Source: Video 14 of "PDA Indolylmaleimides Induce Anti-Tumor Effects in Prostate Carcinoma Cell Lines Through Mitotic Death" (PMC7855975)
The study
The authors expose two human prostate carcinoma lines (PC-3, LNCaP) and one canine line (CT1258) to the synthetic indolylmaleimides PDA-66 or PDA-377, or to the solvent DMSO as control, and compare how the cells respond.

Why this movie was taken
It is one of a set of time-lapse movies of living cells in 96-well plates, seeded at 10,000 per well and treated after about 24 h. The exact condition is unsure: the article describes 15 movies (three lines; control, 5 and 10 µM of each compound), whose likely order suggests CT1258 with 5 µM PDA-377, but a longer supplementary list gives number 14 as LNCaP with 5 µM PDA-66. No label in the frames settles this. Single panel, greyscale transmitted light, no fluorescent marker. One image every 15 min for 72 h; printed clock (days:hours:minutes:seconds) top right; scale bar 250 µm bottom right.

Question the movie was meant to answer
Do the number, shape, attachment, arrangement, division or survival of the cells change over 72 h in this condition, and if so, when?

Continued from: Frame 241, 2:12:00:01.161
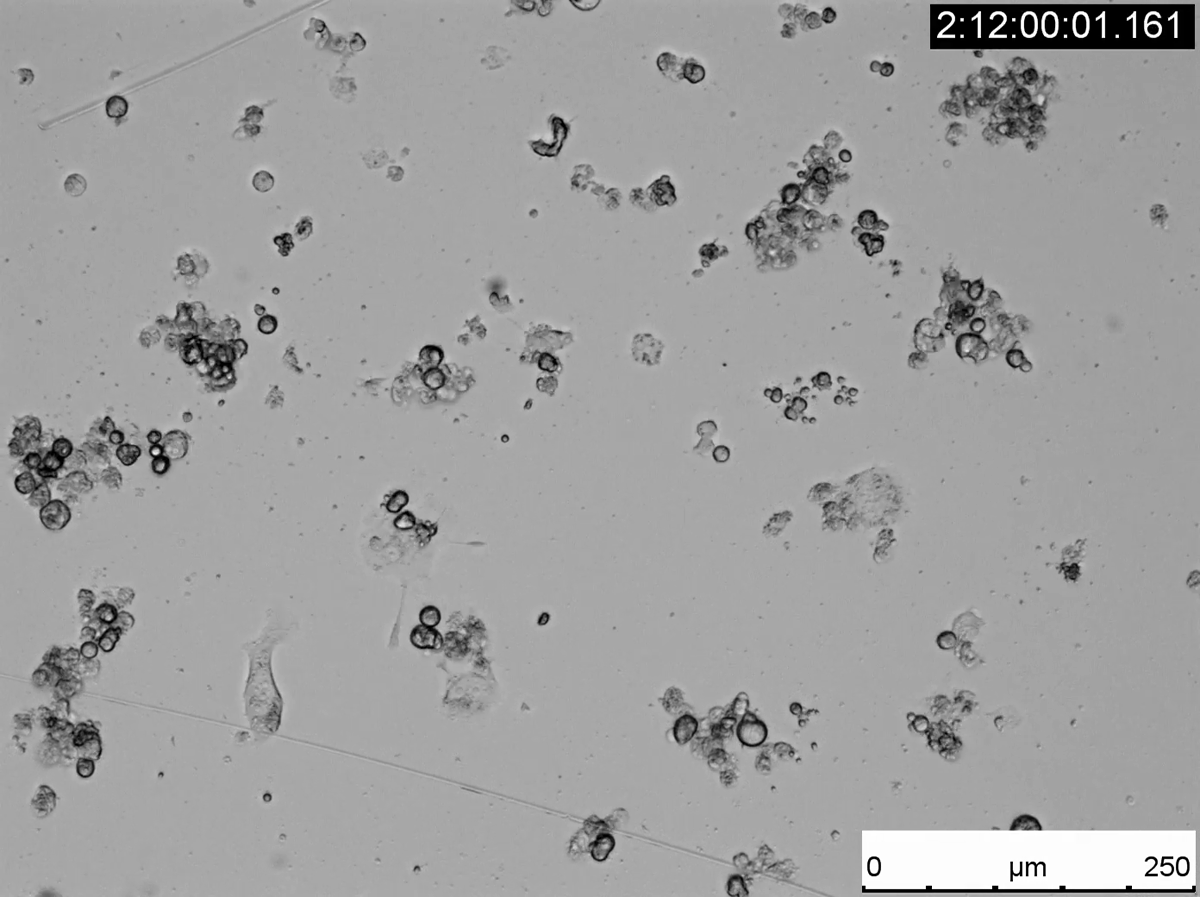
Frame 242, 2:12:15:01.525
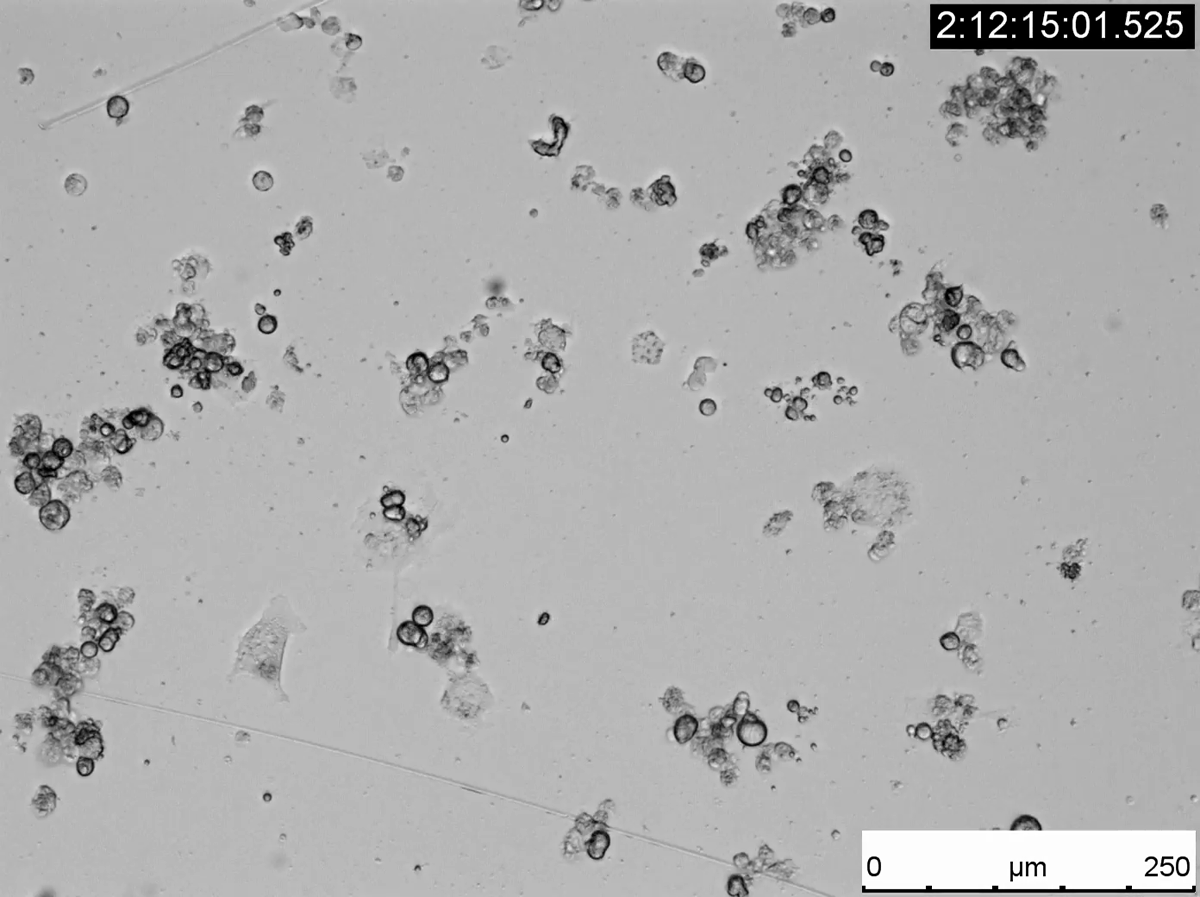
The enlarged cell left by the apparent failed cytokinesis is crawling away from the lower-central cluster, and this interval shows which end leads. In 15 minutes its thick body moves roughly 25 µm toward the pale extension and spreads into a broad, thin sheet, leaving two short points at the opposite end. The extension was therefore the leading lamella, probably driven by actin polymerisation, and the points are adhesions releasing late. Its polarity and traction survive, whatever its ploidy.

Upstream of the lower-central cluster, another broad, thin cell under dark bodies loses its spindle-tipped side process but keeps its long tail, so its processes retract separately.

Adherent cells still haul passengers: a small flat cell near centre moves about 40 µm with its sphere, probably by adhesion or a tether. On the left, dark spheres and a large pale one are drawn closer to their clump. The large sphere in the lower right-central group stays undivided; I see no clean division or new collapse.

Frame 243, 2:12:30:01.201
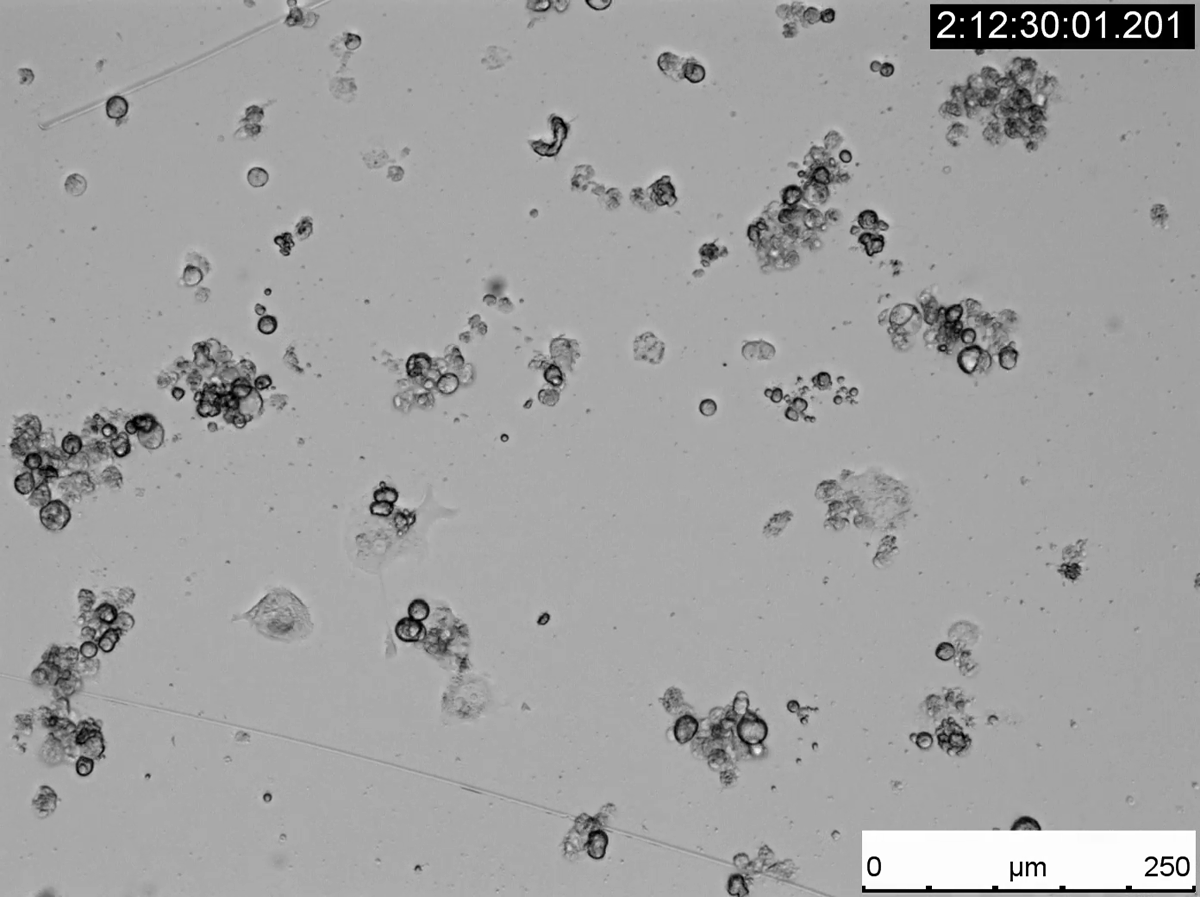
The enlarged cell is completing its step by releasing its rear. The two points vanish and the back edge draws up by about 40 µm, while the front gains little, supporting the earlier reading of them as late-releasing adhesions. It is now a compact fan with a broad, rounded edge and a short tail on its left flank, so actomyosin contraction probably dominates this phase. The new outline suggests it is turning toward the lower-central cluster.

The broad cell carrying dark bodies extends a thin, forked process away from that cluster, while its long tail narrows but remains attached by a small foot beside it. Protrusion away from a held rear should stretch the cell until one end lets go.

The upper clump on the left compacts and shifts, a large pale sphere now showing at its lower edge. Near centre, a small, waisted cell travels about 45 µm, leaving a nearby sphere behind, and its two similar lobes draw up against each other; it was already dumbbell-shaped 15 minutes earlier, so a furrow or a migrating cell's narrow waist are both possible. The large sphere at lower right-centre stays undivided.

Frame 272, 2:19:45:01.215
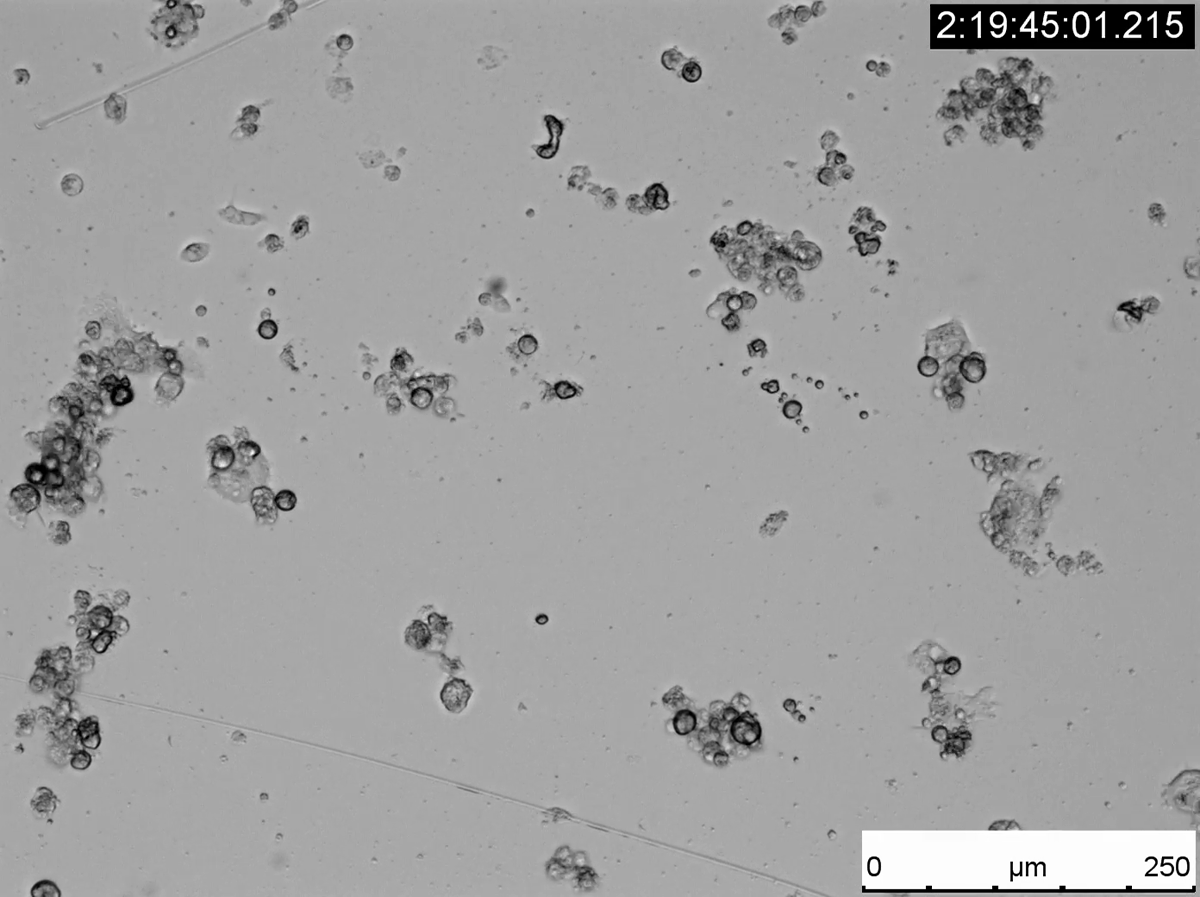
The broad carrier cell is using its long tail as a tow line. The tail's foot, beside the lower-central cluster at 60.5 hours, has reached a pair of rounded bodies by 61.5; as the tail then shortens, they come out of the cluster and lie against the cell by about 64 hours, a tow of roughly 70 µm. Moving with it, they have travelled over 100 µm by 66.5. The tail was probably adhering to these bodies, with actomyosin contraction reeling them in. One is clearly vesicular, probably apoptotic.

The enlarged cell crawls up beside the carrier from 62 hours, is still one intact oval at the edge of the left clump at 64.5, then can no longer be followed separately; it probably joins that clump, where a broad, thin sheet shows by 66.5 hours. It had therefore survived at least ten hours since respreading undivided. Traction also fuses the two left clumps, whereas two right-hand groups join and separate again.

Rounding continues: the flat cell below the lower-central cluster is a sphere by 61.5 hours and still undivided at 67.75, fitting another mitotic hold, though lost grip remains possible. I see no population growth.

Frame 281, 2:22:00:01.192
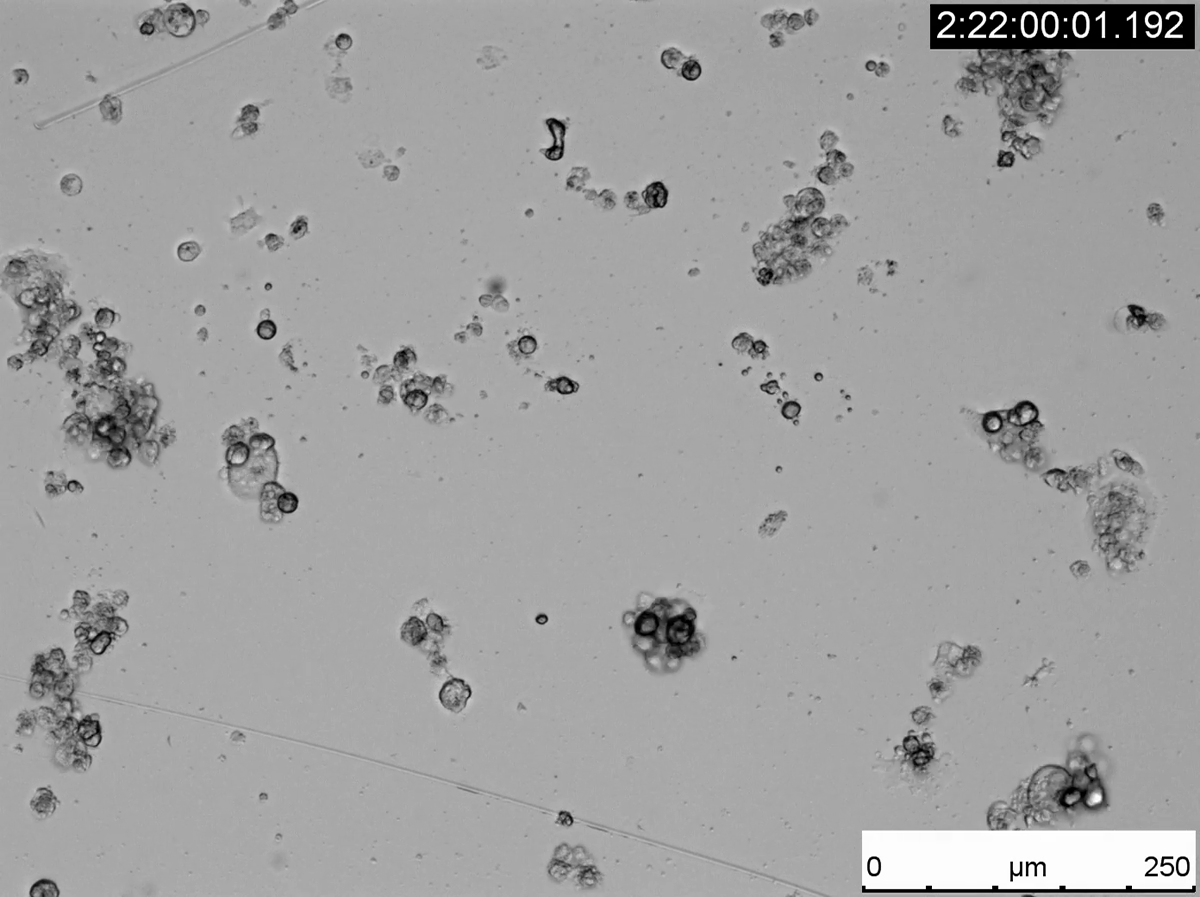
Adherent cells are still strong enough to move whole groups at 70 hours. A spread cell carrying rounded bodies crawls up to the lower right-central group and joins it by 69 hours. Over the next hour the group tightens into a thick ball and moves about 80 µm, its two large, undivided spheres drawn together. Cell–cell adhesion and actomyosin tension on a few remaining substrate contacts would explain both.

To its right, a flat cell under dark bodies spreads away from its tail, which stretches into a straight strand by 69 hours. By 70 hours a branched remnant sits alone there, so the tail probably tore, leaving membrane stuck to the plastic: protrusion outpaced rear release.

The fusion of the left clumps I noted was not stable: they separate around 69 hours, touch again by 69.5, then stretch apart, linked by a narrow bridge. A dark group is hauled over 100 µm into the upper-right clump. Regrouping continues; I see no clean division.

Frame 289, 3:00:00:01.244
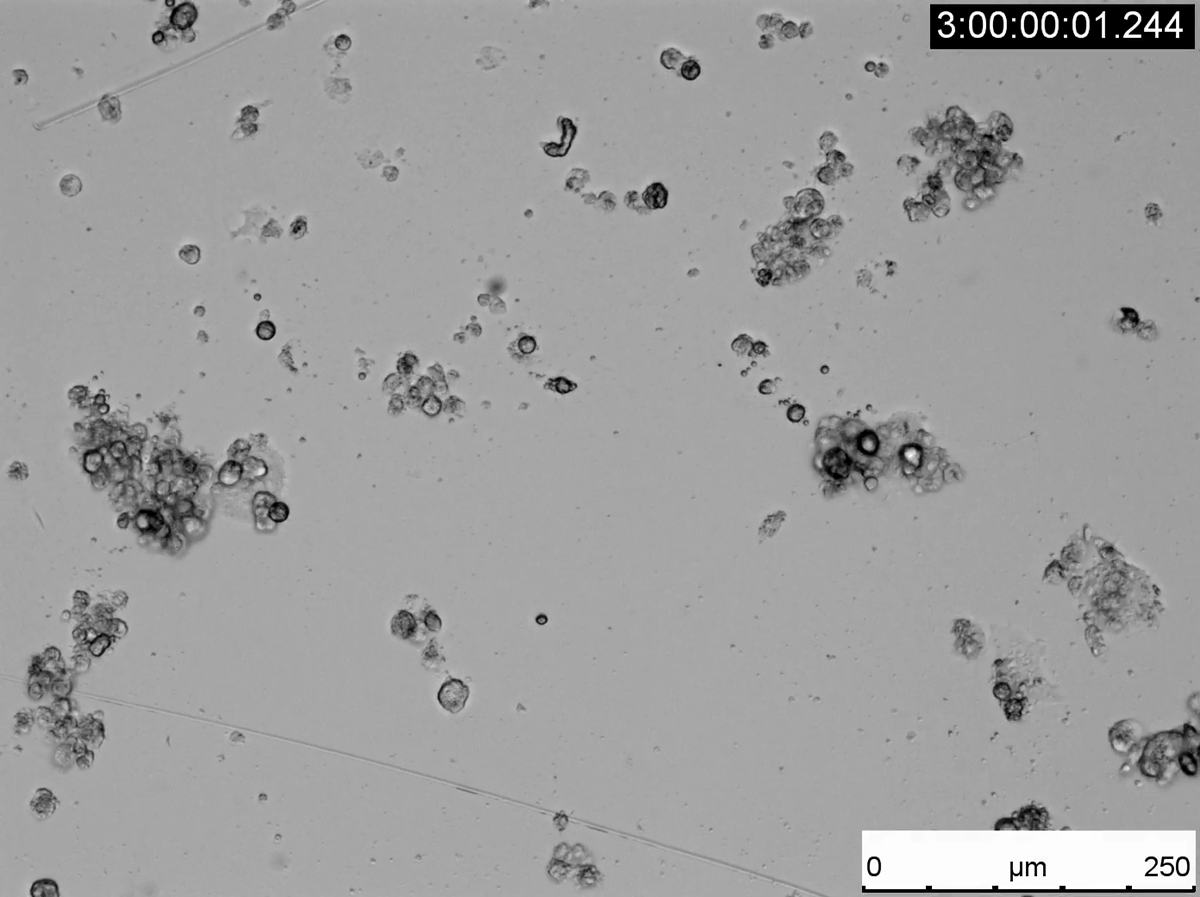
At 72 hours the remaining adherent cells still generate traction, so what fails in this population is expansion, not movement. The tight right-central ball travels roughly 190 µm in two hours and meets a smaller group that has moved toward it; spread cells beneath probably haul both, and cell–cell adhesion seals contact. Part of the ball looks dark and knobbly by about 71.75 hours, which may be the start of apoptosis in one of its two large spheres, but it is too thick to resolve them. The smaller group's two spheres appear as one by 70.75 hours; flattening, overlap or fusion could explain that.

On the left, the bridged clumps rejoin by 71 hours, compact and reach the neighbouring flat cell. At lower right, a flat cell carrying dark bodies crawls about 80 µm behind a broad lamella. The torn tail remnant is gone by 70.25 hours, so it was only weakly anchored.

Over the movie, cells round, linger, respread or die. Several pinch into lobes, but none is seen to yield two healthy, spreading daughters. A mitotic defect fits best, but crediting the compound needs the control.

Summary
Attached carcinoma cells balance integrin grip, actin-driven crawling, cell–cell adhesion and rounding for mitosis. At 0 h the cells are sparse, many spread singly or in small islands, with some already rounded or dead. Over the first hours they round one by one, clearly by 4.5 h, and most stay round for hours, fitting a mitotic hold, although no chromosomes are resolved and lost grip could look alike. Exits diverge from early on. One sphere blebs at 7.5 h and is a single flat disc by 8.5 h; others collapse, as one does by 18 h; several more respread without visible division between 29 and 42 h, and at least one of these is vesicular by 44.25 h. Some pinch as they leave, at 34 h, 41–44.5 h and 52.5 h, without yielding two healthy, spreading daughters. From about 46 h unusually large cells round. Meanwhile, the shrinking minority of spread cells crawls, hauls dead bodies and rounded cells, and gathers the population into clumps. By 72 h granular, mostly dead-looking aggregates dominate, yet a few adherent cells still exert traction.

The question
The movie answers partly. Rounding builds up through the first 4.5 h and deaths from about 9–18 h. By 33.5 h scattered spread cells have largely given way to clumps and isolated spheres, and by 72 h few spread cells remain (compare 0, 33.5, 44.5, 60 and 72 h). Attachment falls but is not lost. I saw no clean division and no expansion, though I made no reliable cell counts, clumps hide cells and cells can cross the field edge. Survival appears to decline, but shape alone cannot prove death. In Video 7 of the same set, which would be the CT1258 solvent control in one likely ordering, cells also round now and then but multiply until they nearly fill the field by 72 h. Failure to expand is therefore not inherent in the culture method, but with labels inferred, and cell line and compound unresolved, the difference cannot be pinned on the drug. PDA-66 blocks microtubule polymerisation in neural progenitors and hardly inhibits GSK-3β (PMC3922486), which would suit a mitotic defect if it is the compound here.

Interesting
First, an enlarged cell pinched into two lobes at 52.5 h, rejoined, spread by 54.25 h and was still crawling at 64.5 h. Another had constricted and rejoined at 34 h. Failed cytokinesis could leave motile polyploid survivors. I am fairly sure of the shape sequences, less of the cause. Histone and tubulin reporters, with DNA content measured afterwards, would test it.

Second, blebbing often did not mean death: cells respread after violent blebbing at 7.5 h, 30.75 h and 39.25 h, the last as two abutting halves that became knobbly by 46.5 h, whereas a respread cell left of centre became vesicular by 44.25 h. In other mitotically arrested cells, slippage and death are competing pathways (PMC3006339); here death can also follow the exit. I am confident of the early cases; tracking single cells with caspase and cyclin B1 reporters would test the timing.

Third, a few spread cells apparently haul corpses and rounded cells, one drawing bodies about 70 µm by 64 h and over 100 µm by 66.5 h. Aggregation may therefore reflect traction by survivors. I am confident of the movement, less of its mechanism; membrane and cadherin labels with ROCK or myosin II inhibition would test it.

